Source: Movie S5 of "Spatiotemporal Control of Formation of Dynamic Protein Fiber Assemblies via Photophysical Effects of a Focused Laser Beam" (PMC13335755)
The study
The authors focus a continuous near-infrared laser (1064 nm) at the air/solution interface of small droplets of purified porcine brain tubulin in water-based buffer containing GTP, and film what the protein does. There are no cells.

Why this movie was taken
It is the fluorescence view of the low-concentration condition, 0.2 µM tubulin, below the reported critical concentration for microtubule growth (about 15 µM at 20°C). No kinesin or ATP is described for this condition. Green is Alexa Fluor 488 on a fraction of the tubulin (dye/tubulin ratio 0.025), so brightness reports where labelled tubulin is. It is a single-panel confocal fluorescence view of the top of the droplet. The laser (1.0 W) is on from t = 0 to t = 300 s and then off. The printed clock appears to be minutes:seconds, from 00:25 to 06:33 in the usable frames; it is not stated that clock zero is laser onset. No scale bar is visible in the frames shown.

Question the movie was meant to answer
How does the distribution of labelled tubulin in a dilute solution change over time, during and after focused laser irradiation?

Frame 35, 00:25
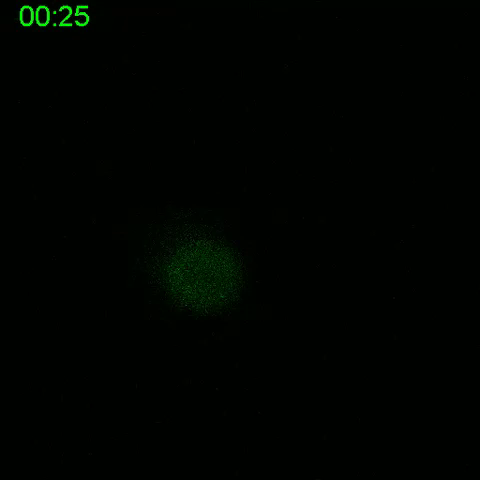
The system is purified brain tubulin, a soluble αβ-dimer that, when loaded with GTP, joins end to end and side by side into microtubules. Growth requires free dimer above a critical concentration. At 0.2 µM this droplet is about 75-fold below the reported value, so dimers should stay dispersed, with any chance oligomers falling apart faster than they grow. Warming lowers the threshold, though probably not far enough on its own here. The experiment asks whether a near-infrared focus at the air/solution interface can gather this sparse protein locally. Water absorbs at 1064 nm, so heating could drive surface-tension (Marangoni) or buoyant flow, and optical forces or adsorption to the interface might help hold what arrives.

Labelled tubulin has just begun to collect. The clock starts at −01:00, and for that minute the field is empty. The protein first shows at about 00:10 as a small spot, then widens and brightens about threefold between 00:13 and 00:25 into a weak, rounded patch with a fainter haze along one side. A static optical section through the droplet cap would have been there from the start, so this is early accumulation, and clock zero is probably laser onset. The paired transmitted-light view of the same event shows a round spot appearing at the same place and time, so material or a surface change accompanies the signal. I see no filaments or dense core.

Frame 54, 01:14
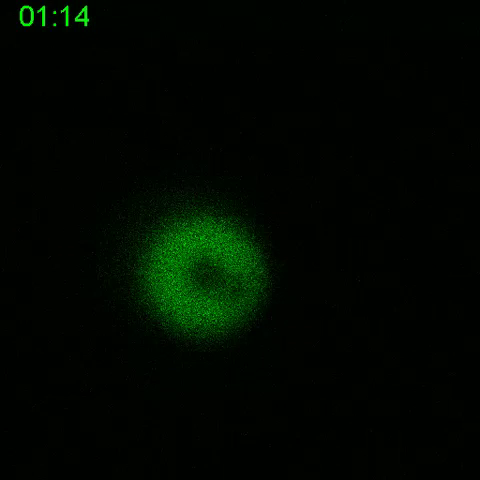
Labelled tubulin is building up around a dim centre, faster than it escapes. Over about 50 s the weak patch brightens more than threefold and widens roughly 1.6-fold, and the dim core appears by about 00:30 and persists.

Diffusion alone would not concentrate dimers, so the laser must supply a drive. Thermal Marangoni flow usually runs along the surface from the hot, low-tension spot outward (PMC13624651), so any convective delivery would probably come from below, rising at the focus and spreading along the interface, where adsorption could retain the protein. Optical forces could add to this.

The paired transmitted-light view changes how I read the core: a compact body appears at the focus at about 00:30, just as the core does. The core probably marks where that body excludes or hides labelled tubulin, though heating, thermophoresis or a surface dimple could deepen it. Between 01:09 and 01:14 a sector beside the core abruptly becomes about 40% dimmer than the rest of the ring. A second small body joins the first on that side at the same moment, so the sector more likely reflects that body than a loss of flow symmetry. I see no filaments, so enrichment here is not evidence of polymerisation.

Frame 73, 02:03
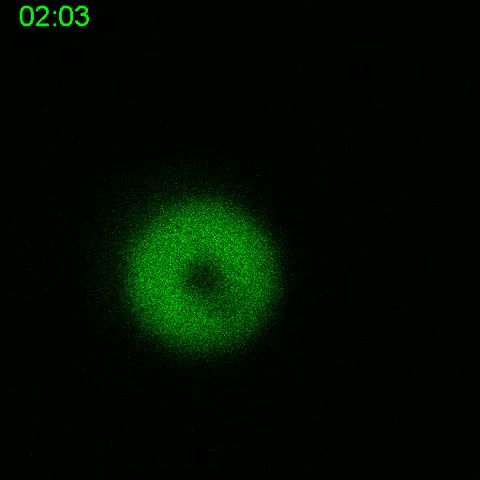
Labelled tubulin keeps collecting at an almost unchanged pace. The ring widens about 1.25-fold in 49 s, a smaller fold-change than before only because it starts larger: the area added is about nine-tenths of that added in the previous interval. Brightness rises by roughly a fifth, so new protein mostly extends the enriched zone outward and packs it only a little denser. That fits steady net supply filling a layer whose density is limited. A slow shift of the curved interface could also widen the signal, but the paired transmitted-light view shows a disc with its own margin growing in step, which favours real material.

The core stays in place and widens only slightly, so its size depends little on how much tubulin has arrived. The dim sector leading from it remains about 35% below the rest of the ring at 02:03, narrower and turned by roughly 30° around the core. The second body beside the focus turns the same way, which supports the idea that this body, not a path of inflow or outflow, makes the sector dark.

The tubulin signal remains smooth, with no resolvable filaments or clumps; this fits concentrated dimers or small oligomers, though dye brightness cannot report assembly state.

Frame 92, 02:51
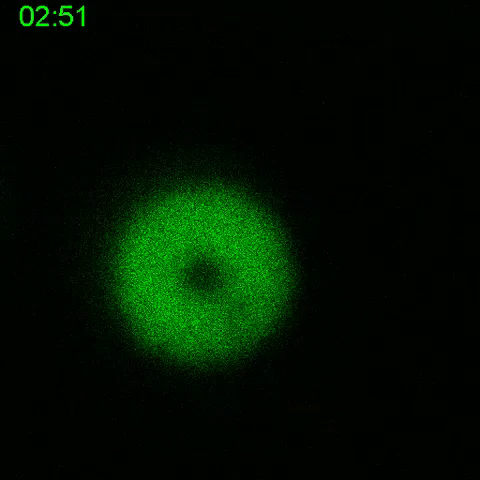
Labelled tubulin is still being gathered into the ring, and the supply shows no sign of running out. The enriched zone widens by nearly another 1.2-fold, roughly 1.4-fold in area, at the same rate of area gain as before, while its brightness rises by about a tenth. A fixed pool spreading by diffusion would dim as it widened, so net influx must continue, unless the interface is shifting through the optical section. Flow probably still delivers protein from the wider droplet, with newcomers filling the margin because inner layers approach a balance of arrival and escape, or perhaps a limit on interfacial adsorption.

The core remains in place and widens only slightly. The paired transmitted-light view still shows the two joined bodies there, so an occupied focus explains the lasting dim centre at least as well as local heating and flow. The dim sector never leaves: it stays on the same side throughout and grows shallower, from about 35% to 27% below the rest of the ring by 02:51. It points along the second body, so it is a persistent shadow or excluded zone that is slowly being filled or outgrown, not a recurring flow path. No filaments are resolvable.

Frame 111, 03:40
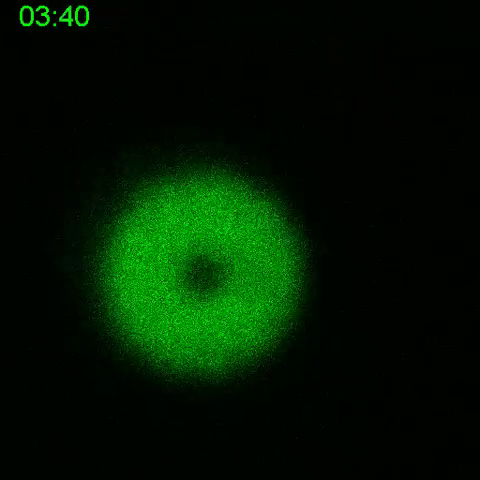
Labelled tubulin keeps gathering, and the enriched zone is becoming more even. Its margin moves outward gradually, widening the ring about 1.13-fold, while brightness rises by about an eighth. The smaller fold-change only reflects a larger starting ring: the area gained is as large as in the last interval and the total signal gain is larger, so net influx has not fallen. The dim sector fades gradually and without returning, from about a quarter below the rest of the ring to about a tenth by 03:40. In the paired transmitted-light view the second body turns back and sits closer against the first, which could account for the shallower sector; mixing of protein into it could contribute.

The core does not close and widens only slightly. In water, free dimers should diffuse across tens of micrometres within seconds to tens of seconds, so unless the core is much larger (its scale is unknown), something must maintain it. The compact body at the focus is now the simplest candidate, with outward flow, thermophoresis or a surface dimple as possible additions. Fine radial striations and a ridged margin are becoming visible in transmitted light, so the disc has structure that the fluorescence does not resolve. Still no filaments are resolvable here, so enrichment remains the only supported change in labelled tubulin.

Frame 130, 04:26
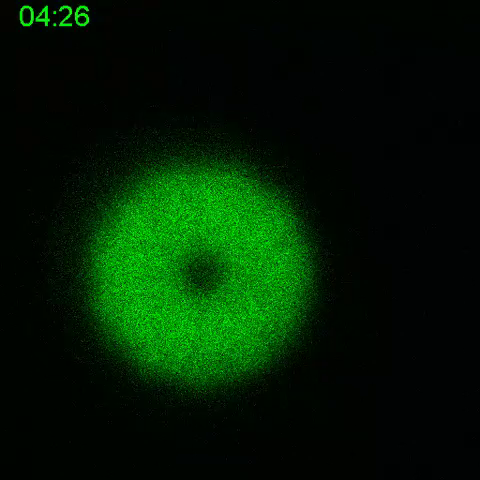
Labelled tubulin is still accumulating at a steady pace. The ring widens about 1.1-fold in 46 s, but on its larger perimeter this adds at least as much area as in the previous interval, and the total signal rises by about a quarter while brightness barely changes. Net influx therefore continues, with the layer extended outward at nearly constant density; arrival and escape are not yet in balance. A slow change in how the optical section cuts the interface could still mimic part of this.

The enriched zone is now nearly uniform around the core, with the dim sector less than a tenth below the rest. Its outer edge fades gradually in fluorescence, but the paired transmitted-light view shows a bright inner circle surrounded by a margin of radial ridges across that fading edge. The soft edge may therefore be a ridged or thinning film and need not mean freely mobile protein. The core persists, slightly wider, around the compact body at the focus. No filaments are resolvable in the tubulin signal; the radial striations in transmitted light could be aligned protein or wrinkles in a surface film, and the movie cannot say which.

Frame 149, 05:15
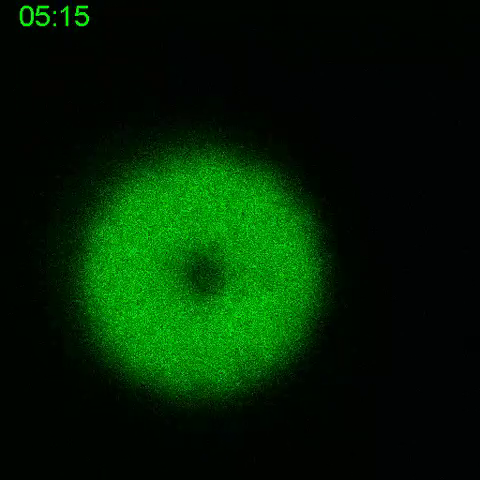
Labelled tubulin is still arriving faster than it is lost: the enriched zone widens about 1.1-fold in 49 s, its area grows by a fifth at the established rate, and total signal rises by about a fifth while brightness stays level. Growth is carried by the margin, so the layer is being extended and not packed more densely.

The informative point is what does not happen. If the stated 300 s ran from clock zero, irradiation ended at 05:00, yet the ring neither pauses, disperses nor fades between 04:58 and 05:15, and the core does not fill. Heat-driven flow in a small heated volume should die away within seconds, so continued growth at the same rate argues that the laser is still on and that the stated duration and the printed clock do not agree.

The tubulin signal is smooth in single views, without resolvable filaments, although the margin is faintly scalloped when neighbouring views are averaged. The paired transmitted-light view shows clear radial striations and ridges in the same disc. The gathered material is therefore radially structured, perhaps as aligned assemblies or as a wrinkled surface film; dye brightness cannot tell these apart.

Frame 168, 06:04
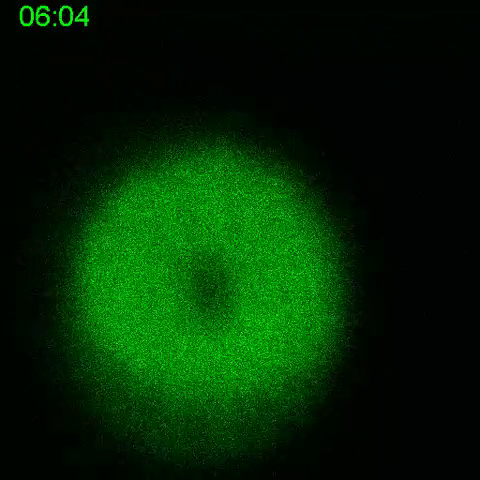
The gathered tubulin approaches a balance and is then suddenly set moving. From 05:15 the margin keeps creeping outward, but after about 05:30 the total signal levels off and the ring thins by roughly a tenth, so arrival no longer exceeds escape (or bleaching and a focus change offset it). The pattern is still intact at 06:02, and by 06:04 it is displaced.

The displacement is a shift of the whole layer, not a loosening of its core. The view superimposes two scan passes: the paired transmitted-light view shows the central body twice, a short distance apart, and the shallow, stretched core and the half-bright apron on the same side are what a shifted second copy of the ring would give.

The simplest reading is that the laser has just gone off, so that the layer is no longer held at the focus and residual flow or a relaxing interface carries it. Clock zero to this moment is about six minutes, longer than the stated 300 s, but another recording in the study, with the same clock style, changes abruptly at 00:00 and again at about 06:00. That makes a timed switch-off more likely than an accidental knock. Nothing yet shows whether the tubulin is mobile dimer, oligomer or film. No filaments are resolvable.

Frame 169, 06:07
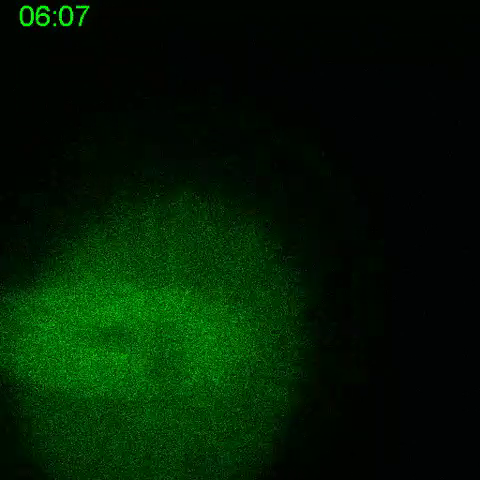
The gathered layer is being carried sideways and is starting to spread, but it is not torn apart. By 06:07 the tubulin and its core have moved well off the former focus toward one side of the droplet. The apparent shearing comes from movement while the view was being taken: the paired transmitted-light view shows the same central body twice, once squashed by its motion, and the bright band is about twice as bright as the surrounding veil, as expected where two shifted copies of one broad layer overlap.

Allowing for that, the layer keeps most of its brightness, perhaps three-quarters to four-fifths of that at 06:02, and its margin lies about 1.2 times as far from the core as before. The protein is therefore probably spreading outward and thinning once the laser no longer gathers it. Radial striations still surround the body in transmitted light, although the sharp inner circle has gone.

Diffusion would blur the ring about a fixed centre, so the sideways shift needs bulk flow, drift of a surface layer, or movement of the droplet. That the body and the surrounding tubulin move together favours a coherent surface layer. Laser switch-off remains the likely trigger. No filaments are resolvable.

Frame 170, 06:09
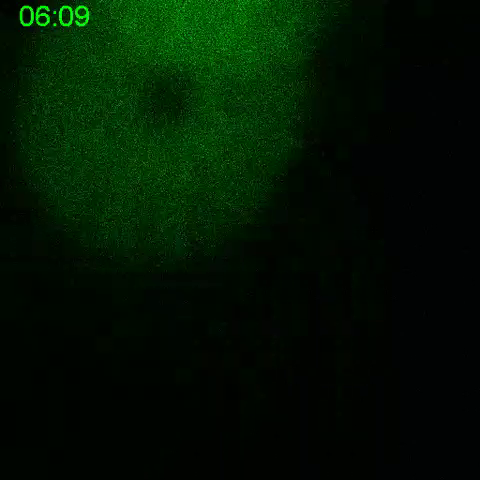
The collected tubulin holds together as it is carried. Within about 2 s the whole enriched zone moves more than half the field to the opposite side of the droplet view, leaving darkness behind it, yet it keeps a rounded margin and a clear, round core. The paired transmitted-light view shows the compact body sitting exactly in that core, with striations still radiating from it. Diffusion cannot do this. Either a surface layer carrying the tubulin and the body drifts as a unit, or the droplet or microscope field has moved; such a large, abrupt reversal makes sample movement a serious possibility.

The brighter part on one side of the core is about twice the level of the rest, as expected where two positions of the moving layer overlap in one view, so it does not show real redistribution. The single layer beneath it is about a fifth less dense than at 06:02, and reaches roughly 1.2 times as far from its core, which fits outward spreading of much the same amount of tubulin.

The core now survives away from the former laser focus, so it does not need local heating or flow to persist: it belongs to the body carried with the layer. No filaments are resolvable.

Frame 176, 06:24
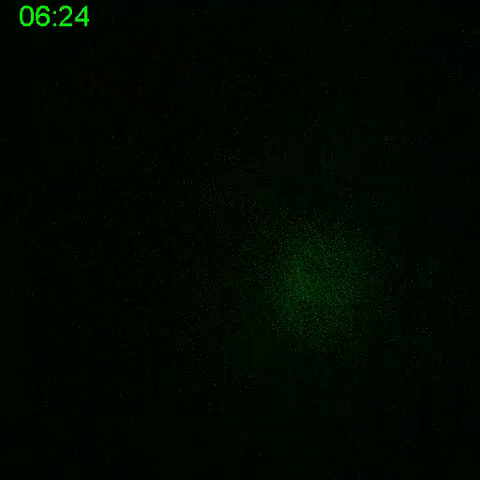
The collected tubulin is thinning from its margin inward while it is carried about. At 06:11 and 06:14 a broad layer still surrounds the core; by 06:19 most of the remaining label sits in a smaller inner patch within a faint, wide halo, and by 06:24 the halo has nearly gone and the total signal is about one-sixth of that at 06:02. The remaining patch is as bright as the one at 00:25 but about one and a half times as wide. The whole assembly shifts repeatedly in changing directions, by residual flow, surface drift or movement of the sample.

With the laser probably off, nothing replenishes the zone, so the outer tubulin may be mixing back into dilute solution. Its outer part fades faster than the inner part, which fits a loosely held periphery and a better retained centre. Some of the fading is optical, because the body also blurs in the paired transmitted-light view by 06:24.

The core travels with the tubulin and is seen until 06:19. The second dim spot between 06:11 and 06:19 is the same core caught twice as it moved, since the transmitted-light view shows two copies of one body with the same neighbour. The body is still there at 06:24, so the core's disappearance may only be blur. No filaments are resolvable in what remains.

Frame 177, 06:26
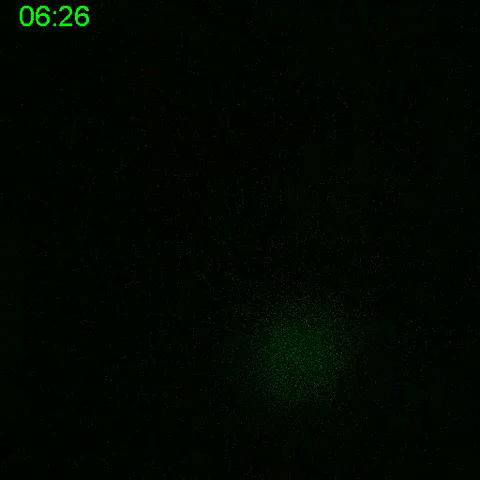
The remaining tubulin is still being moved around and is still fading. In about 2 s the patch shifts by rather more than half its own width, shrinks slightly and dims by about a sixth, close to the loss in the step before. Spreading by diffusion would broaden the patch around a fixed centre, so movement of the whole patch again points to surface drift, residual flow or movement of the droplet or field.

Nothing visible is rebuilding the broad ring, consistent with irradiation being off. The core is not seen, but that does not show that it has filled: in the previous step the compact body was still present within the patch and out of sharp focus in transmitted light, and blur would hide a small dim centre. What remains is therefore probably tubulin held on or around that body, slow to leave because it is adsorbed or assembled there. A mere section through the top of the droplet is less likely, since the field was empty before irradiation. Its true brightness is uncertain while the focus is changing. No filaments are resolvable.

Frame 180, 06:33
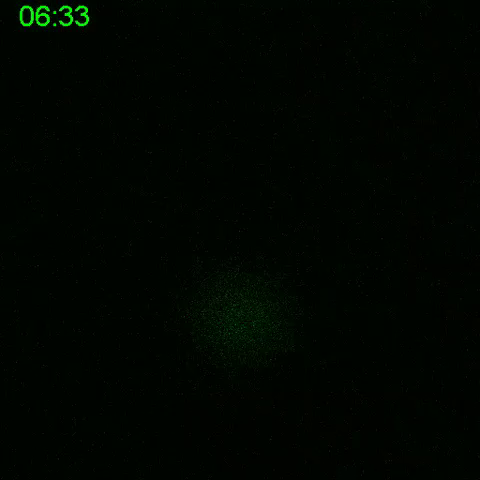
The residual tubulin keeps fading without spreading, leaving a small, faint patch that rides on the compact body. The patch jumps a little more than its own width by 06:28, then drifts partly back in shorter steps; it stays round and shrinks by about a tenth while its peak falls by roughly a quarter. Free dimers diffusing away should broaden it, and shearing flow should stretch it. The paired transmitted-light view shows the body at the patch at 06:28 and 06:33, so tubulin and body move together with the droplet, its surface or the field.

This is not the starting state: before irradiation the field was empty, and the residue is wider but dimmer than the first patch at 00:25. The body is out of sharp focus, so neither the missing core nor the exact brightness can be taken at face value.

The broad ring is not rebuilt once the laser is probably off, suggesting that accumulation needed continued irradiation. Most of the gathered tubulin has left the view within about half a minute, as expected for dilute protein at 0.2 µM, but a minority stays with the body. With no filaments resolved at any point, the fluorescence supports local, largely reversible enrichment with a retained residue; it does not establish polymerisation.

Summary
Purified GTP-tubulin dimers at 0.2 µM should remain dispersed, because they are far below the reported threshold for microtubule growth. The field is empty for the minute before clock zero. Labelled tubulin appears about 10 s after zero, brightens more than threefold between 00:25 and 01:14, and forms a broad ring around a dim core from about 00:30. Its area then grows almost linearly, about 5.5-fold by 02:51 and 10.5-fold by 05:15 relative to 00:25, while its density changes little. Total signal levels off only after about 05:30. The paired transmitted-light view of the same event shows a disc growing in step, a compact body at the focus from 00:30, and later radial striations and a ridged margin. The core coincides with that body; the dim sector beside it (from 01:14, fading gradually) follows a second body.

At 06:04 the layer begins to move as a unit, and by 06:09 it has thinned slightly and spread to about 1.2 times its former radius. Its margin then fades first, leaving about one-sixth of the total signal by 06:24. Apparent shearing and doubled cores are two scan passes superimposed during motion. A faint residue stays with the body; once refocused at about 06:55 it is again a small ring with a dim core, which drifts out of view near 08:45 with little further loss of brightness. No filaments are resolvable in fluorescence.

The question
The movie answers this largely. During irradiation, labelled tubulin goes from undetectable to a widening ring (02:51, 05:15). Afterward the layer is displaced (06:09), most of it is lost within about half a minute (06:33), and a small residue persists for at least two minutes. Clock zero is probably laser onset and about 06:00 switch-off: nothing changes at 05:00, and another recording in the study steps at 00:00 and about 06:00. This conflicts with the stated 300 s. Because the residue is still faint when the body is back in focus, the loss is not just defocus. Brightness cannot distinguish dimers, oligomers and unresolved polymers, and movement of the droplet cannot be separated from surface drift.

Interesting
1. Ring area grows linearly from close to clock zero while density changes little after the early rise. Tubulin could be filling a layer of limited density at constant supply; a diffusive front would also give linear area growth. The growth is secure, the cause is not. Different starting concentrations and an inert fluorescent protein would test this.

2. The core widens about 1.4-fold between 01:14 and 05:57, against about 2.1-fold for the ring, and sits on a compact body that outlasts irradiation. It is therefore probably where this body excludes or hides label, not a pattern needing continuous heating. I am fairly confident of the match, not of what the body is (aggregate, particle or bubble). A z-stack and a second, inert dye would help.

3. Radial striations show in transmitted light but barely in fluorescence. They could be aligned tubulin assemblies or wrinkles in an interfacial film; confidence is low. Polarised-light imaging and electron microscopy of this condition would separate them. The residue that stays on the body after switch-off suggests poorly mobile tubulin, which photobleaching recovery would test.

